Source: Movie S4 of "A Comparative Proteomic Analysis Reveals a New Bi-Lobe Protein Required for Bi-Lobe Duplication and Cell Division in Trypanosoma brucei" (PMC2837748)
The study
The authors compare the proteins of flagellar complexes and of detached flagella from procyclic (insect-stage) T. brucei, a single-celled parasite with one flagellum. They pick out TbLRRP1, a leucine-rich repeat protein, and use tetracycline-inducible RNA interference in the procyclic 29.13 line to test what it does in the cell.

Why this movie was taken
It is one of a set of five used for tracking individual cells: an un-induced control and cells at 24, 48, 72 and 96 h of RNAi. This one is 72 h after induction. Cells were diluted in fresh medium to about 100,000 per ml, and 10 µl was loaded into a hemocytometer and imaged with a 20x objective. Single grey-scale view, no fluorescent marker; the straight crossing lines are the chamber grid. One image about every second for 1 minute, though the usable frames here run to about 25 s. Clock at top left; scale bar 50 µm.

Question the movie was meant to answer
How do cells move at this stage of TbLRRP1 RNAi?

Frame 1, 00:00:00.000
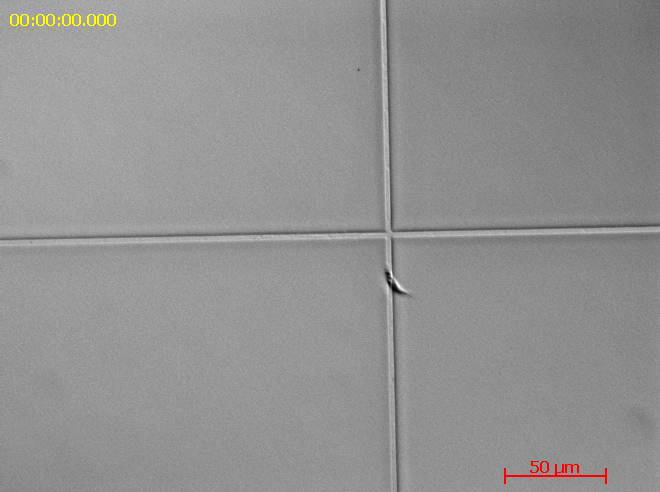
The system is a single procyclic trypanosome, a cell driven by one flagellum. In normal *T. brucei*, the flagellum leaves a pocket near the posterior end and runs forward along the body, held there by the flagellum attachment zone. Dynein motors bend its 9+2 axoneme, with the paraflagellar rod alongside. Waves travelling mostly from tip to base pull the cell along with the flagellar tip leading, while base-to-tip waves tend to make it tumble and reorient.

RNAi against TbLRRP1 has been on for 72 h, several normal division cycles. Remaining protein should be diluted, and any flagella or attachment structures built in that time would have formed with less of it. The test is whether such a cell still turns beating into net travel, which needs a working motor, proper attachment and a suitable body shape. Knockdown in this particular cell is assumed, since nothing here reports protein level.

The one clear cell is slender and gently curved, roughly 19 µm long, with a thicker end on the grid line and a fine tapered end. The taper is probably the anterior, but the flagellum is not resolved. The cell has kept an elongated form rather than rounding up; one still cannot show whether it is beating, swimming or stalled.

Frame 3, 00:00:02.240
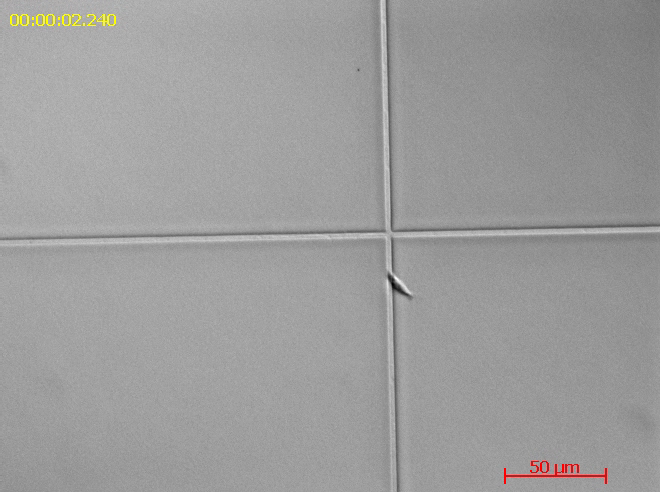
The flagellar motor is probably still working in this cell, but its bending is not producing travel. The body goes from a gentle curve to a shallow S at about 1 s, then to a nearly straight spindle by 2.2 s. Changes this quick are what an attached, beating flagellum does as it bends the microtubule-supported body; drift or Brownian motion would shift or rotate a rigid cell without reshaping it. Rolling of a curved cell could add to the apparent straightening.

The cell shifts a few micrometres toward its tapered end, then falls back, leaving it within about 1-2 µm of its start and pointing the same way. Normal procyclic cells commonly swim several micrometres per second. Waves that cancel, poor coupling of beat to body, or adhesion to the glass could all explain this, and so could a brief pause. One image per second is far too slow to show wave direction or beat rate.

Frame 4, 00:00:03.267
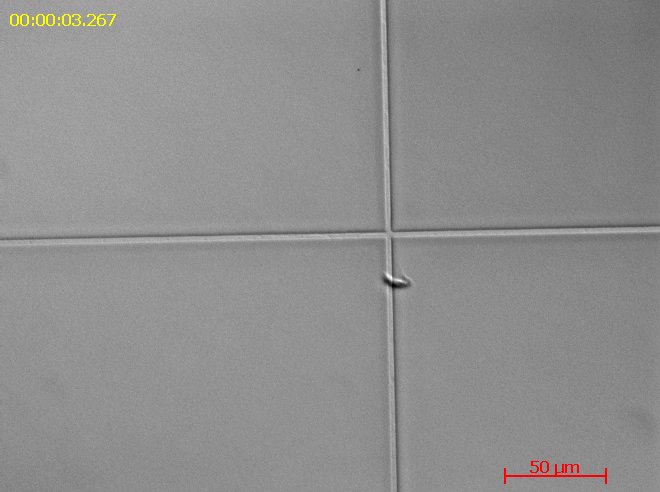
The cell is now bending hard at its tapered, probably anterior, end, which turns it without carrying it forward. Within about a second the nearly straight spindle has become a shallow U with the tip hooked back on itself, and the main body axis has swung roughly 30°. Such a sharp local bend strengthens the case for active dynein-driven bending, since passive drift could not make it and rolling alone is a poorer explanation. In normal trypanosomes the thin anterior is probably also the most flexible part, because fewer body microtubules stiffen it.

The bend in the anterior lies about 7 µm from where the tip was, and the hooked tip itself has moved about 12 µm, while the thick end shifts only about 3 µm and the body's middle about 1 µm. That resembles the reorienting phase of a tumble. In tumbling normal procyclics the proximal flagellum usually holds the body curved while waves run from its middle toward the tip (PMC6737910), which would move the anterior most. Loose adhesion of the thick end to the glass would also make it pivot. Normal cells tumble too, so one turn cannot be assigned to TbLRRP1 loss.

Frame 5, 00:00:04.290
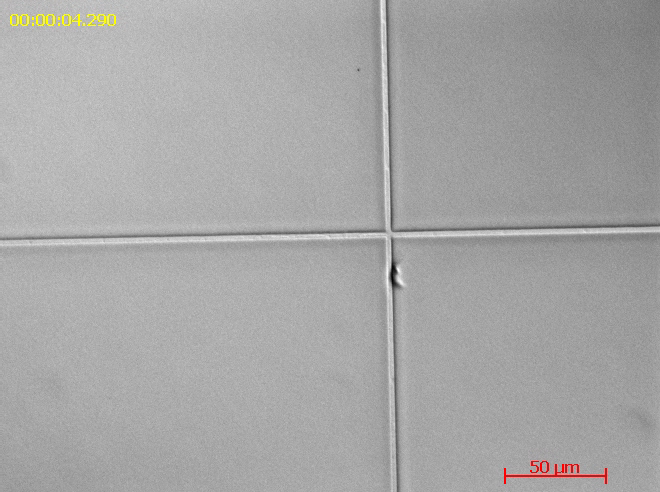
The cell is still turning and bending without a clear run, now with its whole body involved. In one second its long axis swings from lying across the grid line to lying nearly along it, a turn of at least about 60°, while the body's middle moves only about 4 µm. The thick end no longer projects across the line and has moved several micrometres, so I now think firm adhesion at that end is less likely; loose contact elsewhere remains possible.

The body looks like a kinked C about 14-16 µm end to end, with a faint, blurred fine extension of a few micrometres at the end nearest the grid crossing. The microtubule corset does not contract like muscle, so the modest shortening probably reflects folding by the flagellum plus tilt that takes the fine end out of focus. This fits continued tumbling powered by a working axoneme: strong bends, but no sustained wave pulling the cell tip-first. The blurred fine end is probably the anterior that was hooked a second earlier, now turned toward the crossing, although the blur leaves this uncertain.

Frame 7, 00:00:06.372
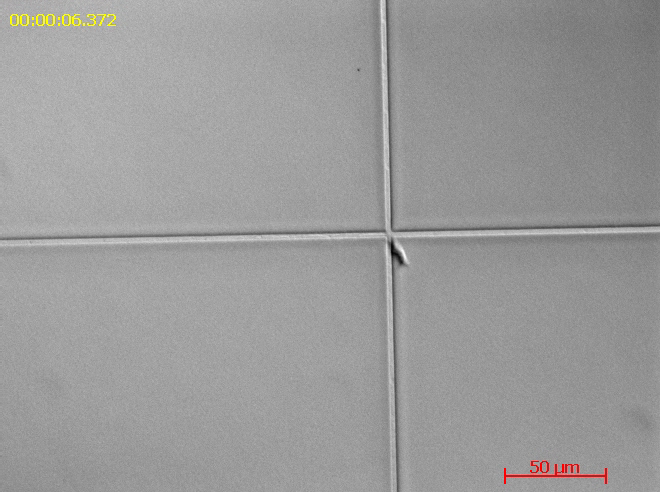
The cell now travels as well as bends, so its beating can produce displacement, at least briefly. Its middle moves about 12 µm along the grid line to the crossing in 2 s, roughly 6 µm in each second. At nearly 6 µm/s this is within the range of ordinary procyclic swimming, and it weakens my earlier ideas of firm adhesion or complete uncoupling of beat from body. The grid stays still, so the stage did not shift; local flow could have added some movement.

The body is still reshaping: a C that is first bent one way, then the other, opens into a nearly straight form about 19 µm long, with its axis swung about 50° in the last second. This is probably flagellar bending unfolding the body, perhaps with less tilt. The end nearest the crossing leads and is the finer one, while the trailing end is broad and blunt, so the cell is probably moving tip-first. Two seconds cannot separate a short run from a displacement during tumbling.

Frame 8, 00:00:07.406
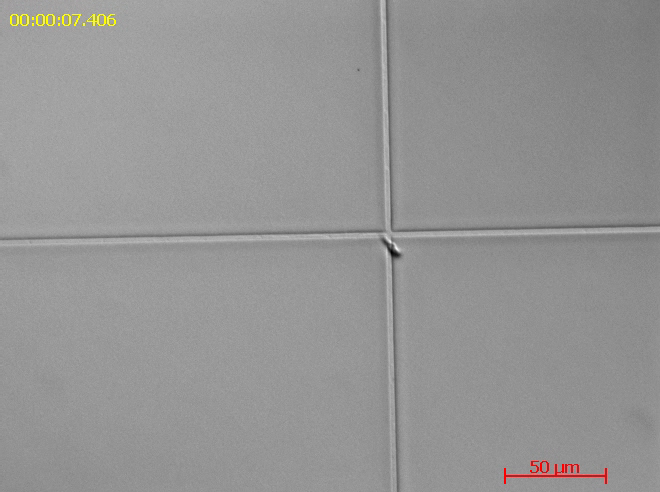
The cell keeps travelling and now moves mainly along its own long axis, as expected if the flagellum is driving it. Both ends shift about 3-5 µm the same way in one second, the end nearest the grid crossing leads, and the body passes over the grid line. The axis turns only about 10°, so this is a translation more than another tumble. At about 3.5 µm/s the cell is slower than over the previous 2 s but has not stopped, which makes a short run more likely, although slow local flow is not excluded.

The body is a nearly straight rod about 17-18 µm long with one slight bend. Probably the strong folding has given way to smaller bends that push more steadily, but a single snapshot could catch a straight phase of the beat. The leading end is still the finer one and the trailing end stays blunt, so tip-first swimming remains the better reading; wave direction itself is not seen.

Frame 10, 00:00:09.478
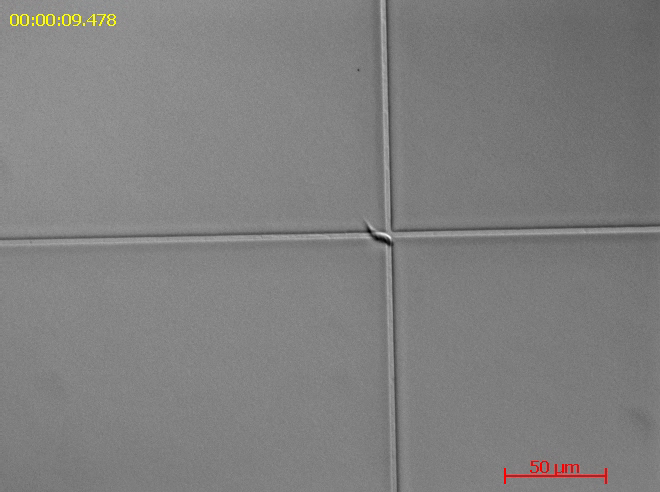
The cell is swimming, probably tip-first. Its middle advances about 4 µm in each of the two seconds, roughly along its long axis, with the same end leading as before. That end shows as a fine taper and the thicker end trails, so the leading end is probably the anterior. This fits tip-to-base waves, though wave direction is still not seen.

The body bends as it goes: the axis swings about 30° one way, then most of the way back, and the rod becomes a shallow S. Alternating swings with steady progress are what an attached, beating flagellum produces, and drift alone would not explain the reshaping. Visible length hardly changes, at about 18-19 µm, so the bending is going into small waves along the body and not into folding.

At 72 h of RNAi, this cell can therefore probably sustain about 5 s of travel at 4-5 µm/s; without the control, reduced motility cannot be judged.

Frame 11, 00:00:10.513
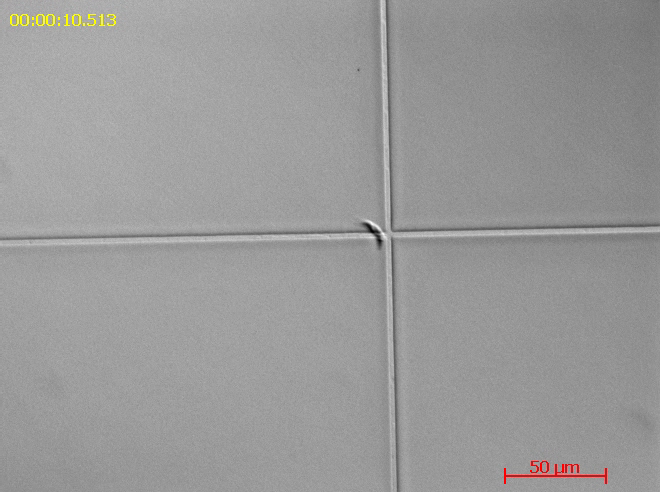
The cell is still making headway in the direction of its probable anterior, slightly more slowly and with more of the beat going into sideways bending. Its middle moves about 3 µm in this second, against 4 µm in each of the two before. The leading tip moves about 4-5 µm, and the trailing end about 5 µm, partly to the side, while the overall axis turns only several degrees. The shallow S has become a single C-shaped arc, with the end-to-end length little changed.

Going from two opposed bends to one is what a flagellar wave passing along the attached body could produce, perhaps with some rolling, and it shows the axoneme is still bending the cell. At one image per second, many beats are missed, so the order of shapes gives no wave direction. The leading end is still the finer of the two, which keeps the tip-first reading. The slowing could be ordinary variation within a run or the start of another turn; one interval does not point to TbLRRP1 loss.

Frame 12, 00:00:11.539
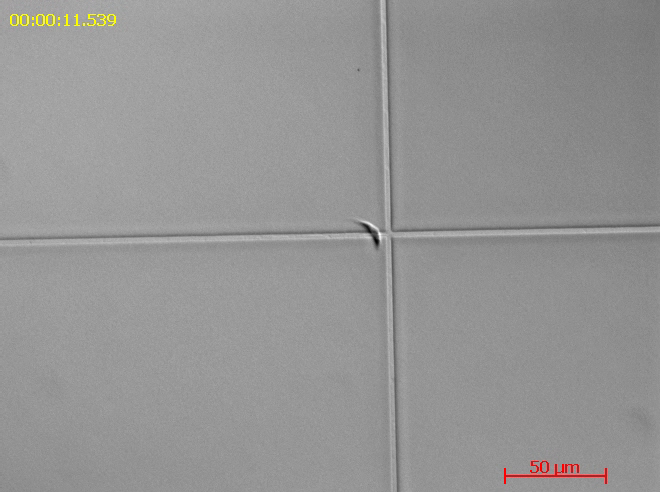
The cell's forward run has stalled, at least for this second, though the flagellum is probably still bending the body. The middle of the cell shifts by only about 1 µm, against 3-5 µm in each of the preceding seconds, and the body axis turns no more than several degrees. The fine end away from the grid crossing reaches about 2-3 µm farther out, while the thicker end beside the crossing stays almost in place.

The body keeps the same C-shaped arc, with a slightly sharper bend near its middle. Holding one bend between snapshots could mean that the beat has slowed, or that many beats have passed and been caught at a similar phase. The thicker half also looks darker, which probably reflects rolling or tilt more than a real change in girth.

A pause between swimming and reorienting, or brief contact with the glass, would both explain the stall. Normal cells pause too, so this is not yet evidence of a TbLRRP1 defect.

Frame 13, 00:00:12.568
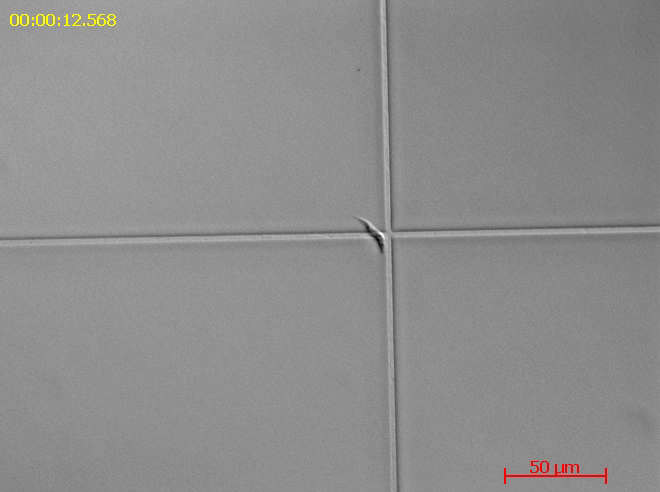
The flagellum is probably still bending the body, but the cell remains stalled. The C-shaped arc has opened into a nearly straight form with small ripples. The fine end away from the grid crossing moves only about 1 µm and the thicker end about 3 µm, almost directly away from each other. The middle therefore shifts just 1-2 µm and the axis hardly turns, so this is mostly unbending in place, not a new run or tumble.

The cell now spans about 22 µm, so the 19 µm I treated as its starting length was probably shortened a little by bending or tilt. Several shallow bends in place of one fit a wave along an attached axoneme, though rolling could also alter the outline. The finer end still points away from the crossing, as it did during the run, which supports it as the probable anterior, although the flagellum itself is not resolved.

Two seconds without progress make a pause or light contact with the glass more likely than a chance beat phase. Neither is specific to TbLRRP1 loss.

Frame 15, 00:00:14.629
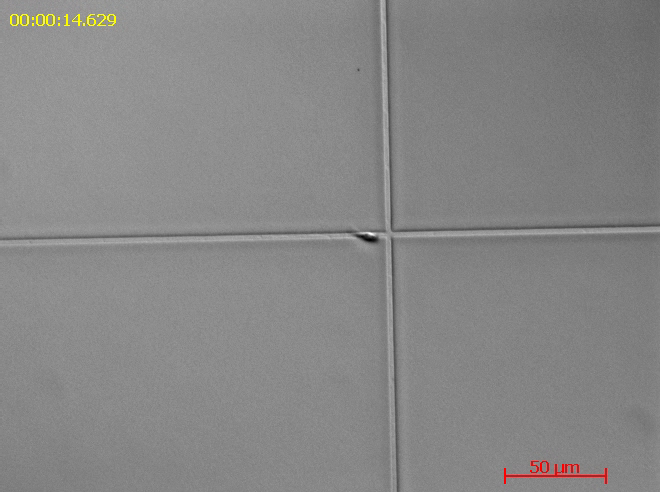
The cell has gone from unbending in place to folding and turning, so the flagellar motor is probably still bending the body. Within a second the straightened cell becomes an arc with its fine end hooked sharply back, and its span drops from about 22 to 18 µm. By 14.6 s the hook has opened and the body, about 17 µm long with a blurred fine end, lies almost along the grid line, its axis having turned roughly 40° in all. Its middle moves about 5 µm over the two seconds, nearly all of it in the second one, so this is mainly reorientation, resembling the hooked bend and turn at 3-4 s.

Hooking of the fine end again suggests that it is the flexible anterior. The thick end shifts about 7 µm, arguing against firm attachment there. The shortening probably combines folding with tilt, since part of the cell is blurred.

A run, a stall and now another turn fit run-and-tumble swimming, which normal procyclics also show. Only comparison with the control could show whether TbLRRP1 loss makes turns more frequent.

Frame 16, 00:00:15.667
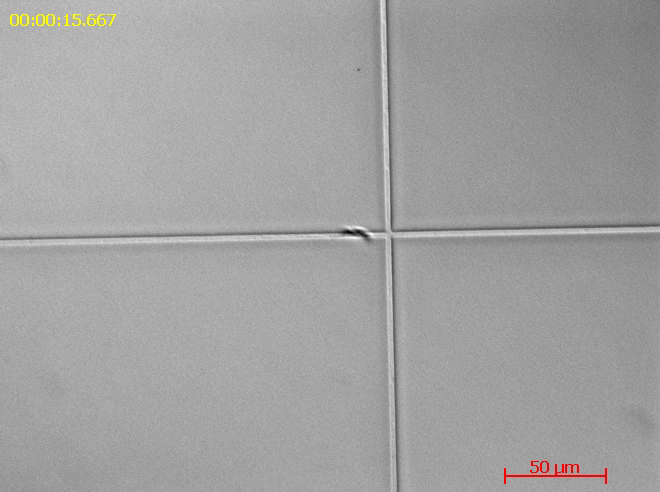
The cell has started to move along the grid line again, away from the crossing, so the turn has probably given way to a new run. Its middle moves about 4-5 µm in one second, close to the pace of the earlier run, and both ends go the same way, the leading end by about 5-6 µm and the trailing end by about 3-5 µm. Visible length rises only slightly, from about 17 to 18 µm, so most of the shift is true displacement and little of it is unfolding.

The body has changed from a nearly straight form to a shallow arch, which shows that the flagellum is probably still bending it. The axis turns by less than about 10°, so the reorientation seen up to 14.6 s has at least paused.

The end that hooked at 13.6 s, the probable anterior, faces this way, so the cell is probably swimming tip-first. The leading end is blurred on the grid line, however, and one second cannot show that the run will last.

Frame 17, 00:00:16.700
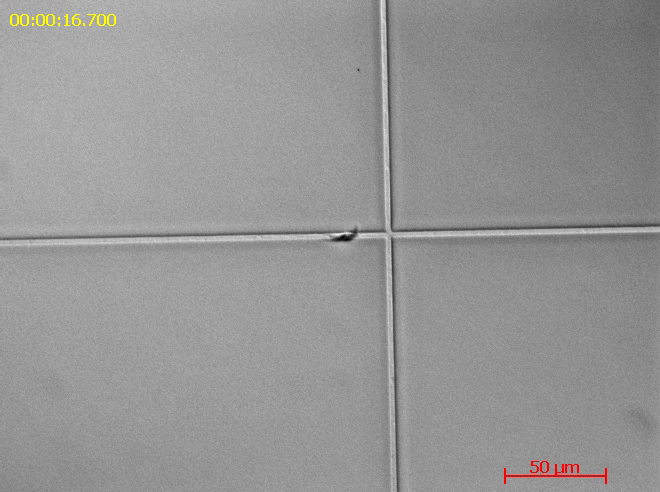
The cell is holding its run along the grid line and speeding up. Its middle moves about 6-7 µm away from the crossing in one second and both ends go with it, with visible length nearly unchanged at about 18-19 µm, so this is travel and not unbending. The pace matches or slightly exceeds the fastest part of the earlier run, so the stall and turn were temporary and flagellar thrust was not lost.

The body's curve has flipped: the shallow arch has become an arc bent the other way, its trailing end turned up across the line, and the axis has swung about 25-30°. Alternating bends during travel fit an attached, beating flagellum, although rolling of a curved cell could also reverse the curve.

The upturned trailing end looks thin, and the leading end is blurred, so outline alone does not give polarity here. The same end has led since the turn, and it was the finer one before, which favours tip-first swimming. One second of travel cannot show an effect of TbLRRP1 loss.

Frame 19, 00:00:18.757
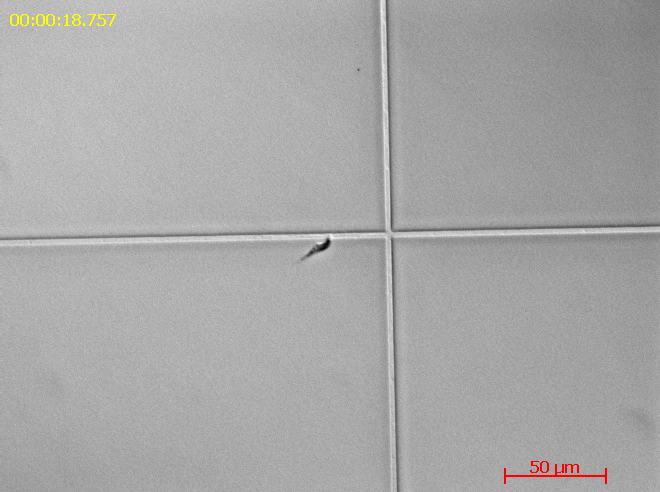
The cell is holding its run, still probably swimming tip-first. Its middle advances roughly 6-7 µm in each of the two seconds, which with the second before makes the steadiest and fastest travel so far, and both ends move with it. As the cell leaves the grid line its leading end shows as a fine taper, with the thick part of the body behind. That fits tip-to-base waves pulling the cell along, although no wave is resolved.

The heading swings about 15-20° away from the line, mostly in the first second, then stays nearly constant. Visible length stays near 19-20 µm while the thin hook at the trailing end shortens to a blunt bend. The flagellum is therefore probably spending its bending on thrust and little on folding the body.

At 72 h of RNAi, this cell can still swim in a directed way for about 4 s. Any defect from TbLRRP1 loss would have to lie in how often or how long it runs, or in other cells.

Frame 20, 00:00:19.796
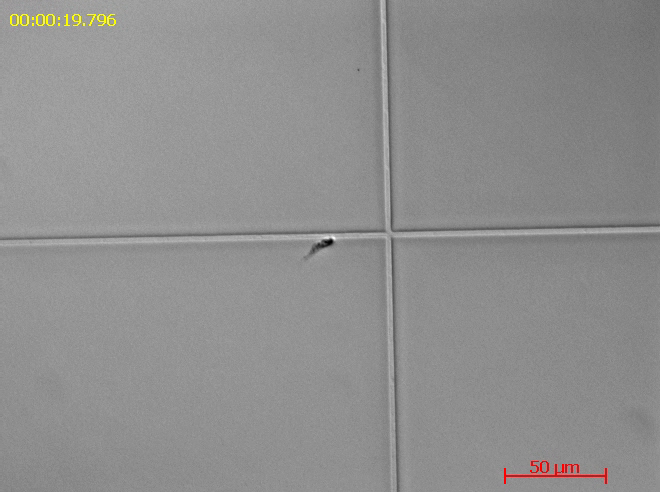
The cell's run has ended, at least for this second: it has stopped advancing and slipped back slightly, while its body keeps bending. Both ends shift about 2 µm toward the thick end, opposite to the preceding travel at 6-7 µm/s. At this scale a stop is immediate once net thrust is lost, because water's viscosity leaves a trypanosome no momentum to coast on.

The thick half now lies at a shallower angle to the grid line while the tapered front still points away from it, giving a gentle kink. Overall heading changes only a few degrees and visible length falls slightly to about 19 µm, so this is not yet a folded turn like that at 13.6-14.6 s. The fainter taper probably reflects tilt or rapid beating.

The small backward shift could come from brief base-to-tip waves, from cancelling strokes or from local flow. A second stall after a run shows intermittent swimming, but normal procyclics also pause.

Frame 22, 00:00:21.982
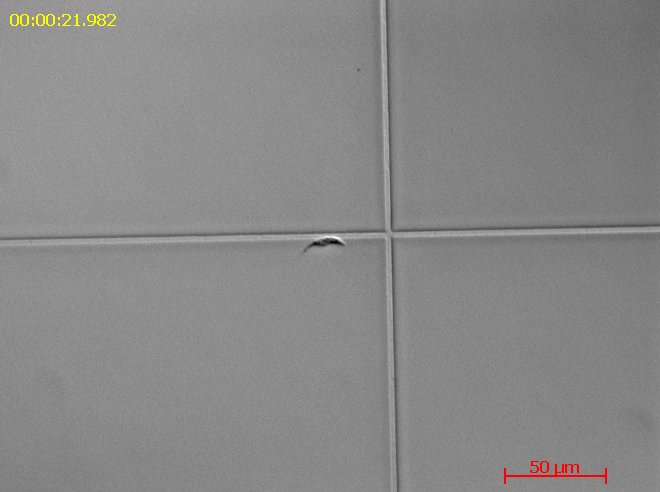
The cell remains stalled, and its bending is going into reshaping and slow turning, not travel. Over about 2 s its middle moves only 2-3 µm, toward the end that trailed during the run. That end reaches about 5 µm farther back, while the fine, probably anterior end does not follow and swings 3-4 µm toward the grid line. This is therefore mainly unfolding, not clear base-first swimming, which makes the reverse-wave explanation I offered for the slip at 19.8 s less likely.

The gentle kink becomes a smooth arch about 20 µm long, its axis turning roughly 20° in two steps. The formerly blunt rear now also tapers, so its bluntness was probably tilt or folding, with the cell now lying flatter in focus.

A slow beat, strokes that cancel, or light contact with the glass could each explain about 3 s without progress. The earlier stall looked similar and was followed by a turn and a run, so this one need not mean lasting loss of thrust.

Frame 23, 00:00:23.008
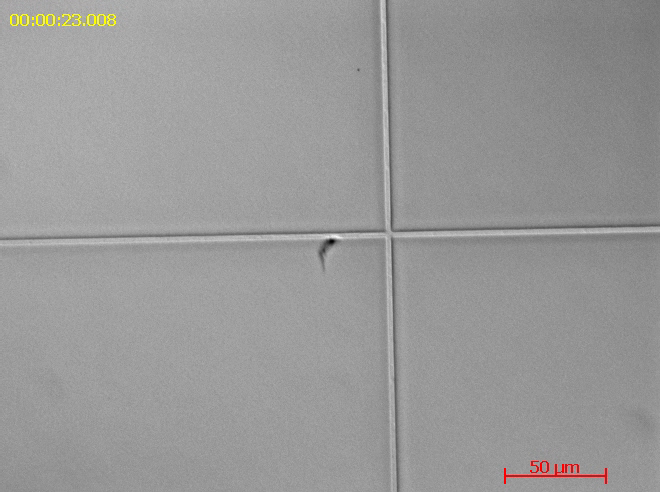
The cell has gone from the stall into a sharp turn, so its flagellum is probably bending it strongly again. In one second the fine, probably anterior end sweeps about 13 µm away from the grid line, while the thicker end moves only 4-5 µm and the middle about 4 µm. The body axis swings roughly 55°, and the smooth arch becomes a tighter hook about 18 µm end to end. A large arc at the thin end with little travel is reorientation, and it reverses the slow swing toward the line seen at 22 s.

As in the turn at 3-4 s, the tapered end moves most, as expected of a flexible anterior. Light contact at the thick end could help it pivot, but that end is not firmly fixed. Its darkening suggests tilt, though the line adds contrast.

Run, stall and turn have now occurred in that order twice, so the second stall was not lasting loss of beating. Whether such turns are unusually frequent after TbLRRP1 RNAi needs the control.

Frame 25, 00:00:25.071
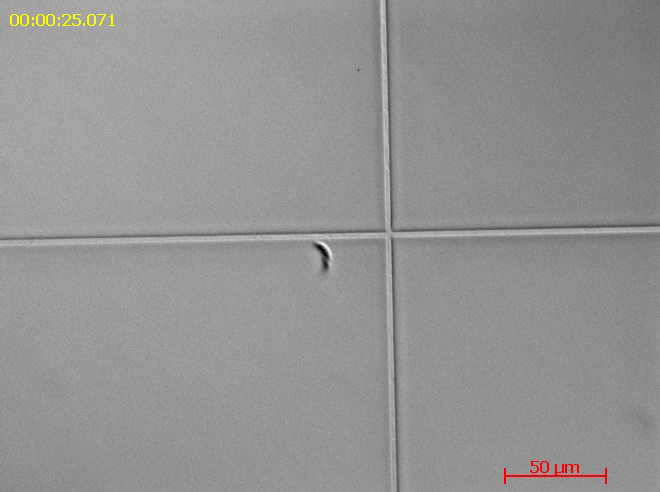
The cell is still turning in place, more slowly, so the flagellum is probably bending it without net thrust. The long axis swings about 25° in the first second and about 10° in the next, continuing the turn begun by 23.0 s, while the middle moves only about 4 µm. The hook folds to about 17 µm, then opens to an 18 µm arc bent the opposite way. Alternating bends again suggest an active axoneme, with rolling a possible contributor.

This time the end nearer the grid line sweeps about 11-13 µm and the formerly fine end moves only about 2 µm, so my argument that the anterior moves most in turns is weaker. Light contact there could make it a pivot. The line-side end now tapers and the other looks blunter, but that one is also blurred and probably tilted out of focus, leaving polarity unsettled.

Over 25 s this 72 h cell ran, stalled and turned repeatedly: motility persists but is intermittent. Whether TbLRRP1 loss shortened its runs needs the control and more cells.

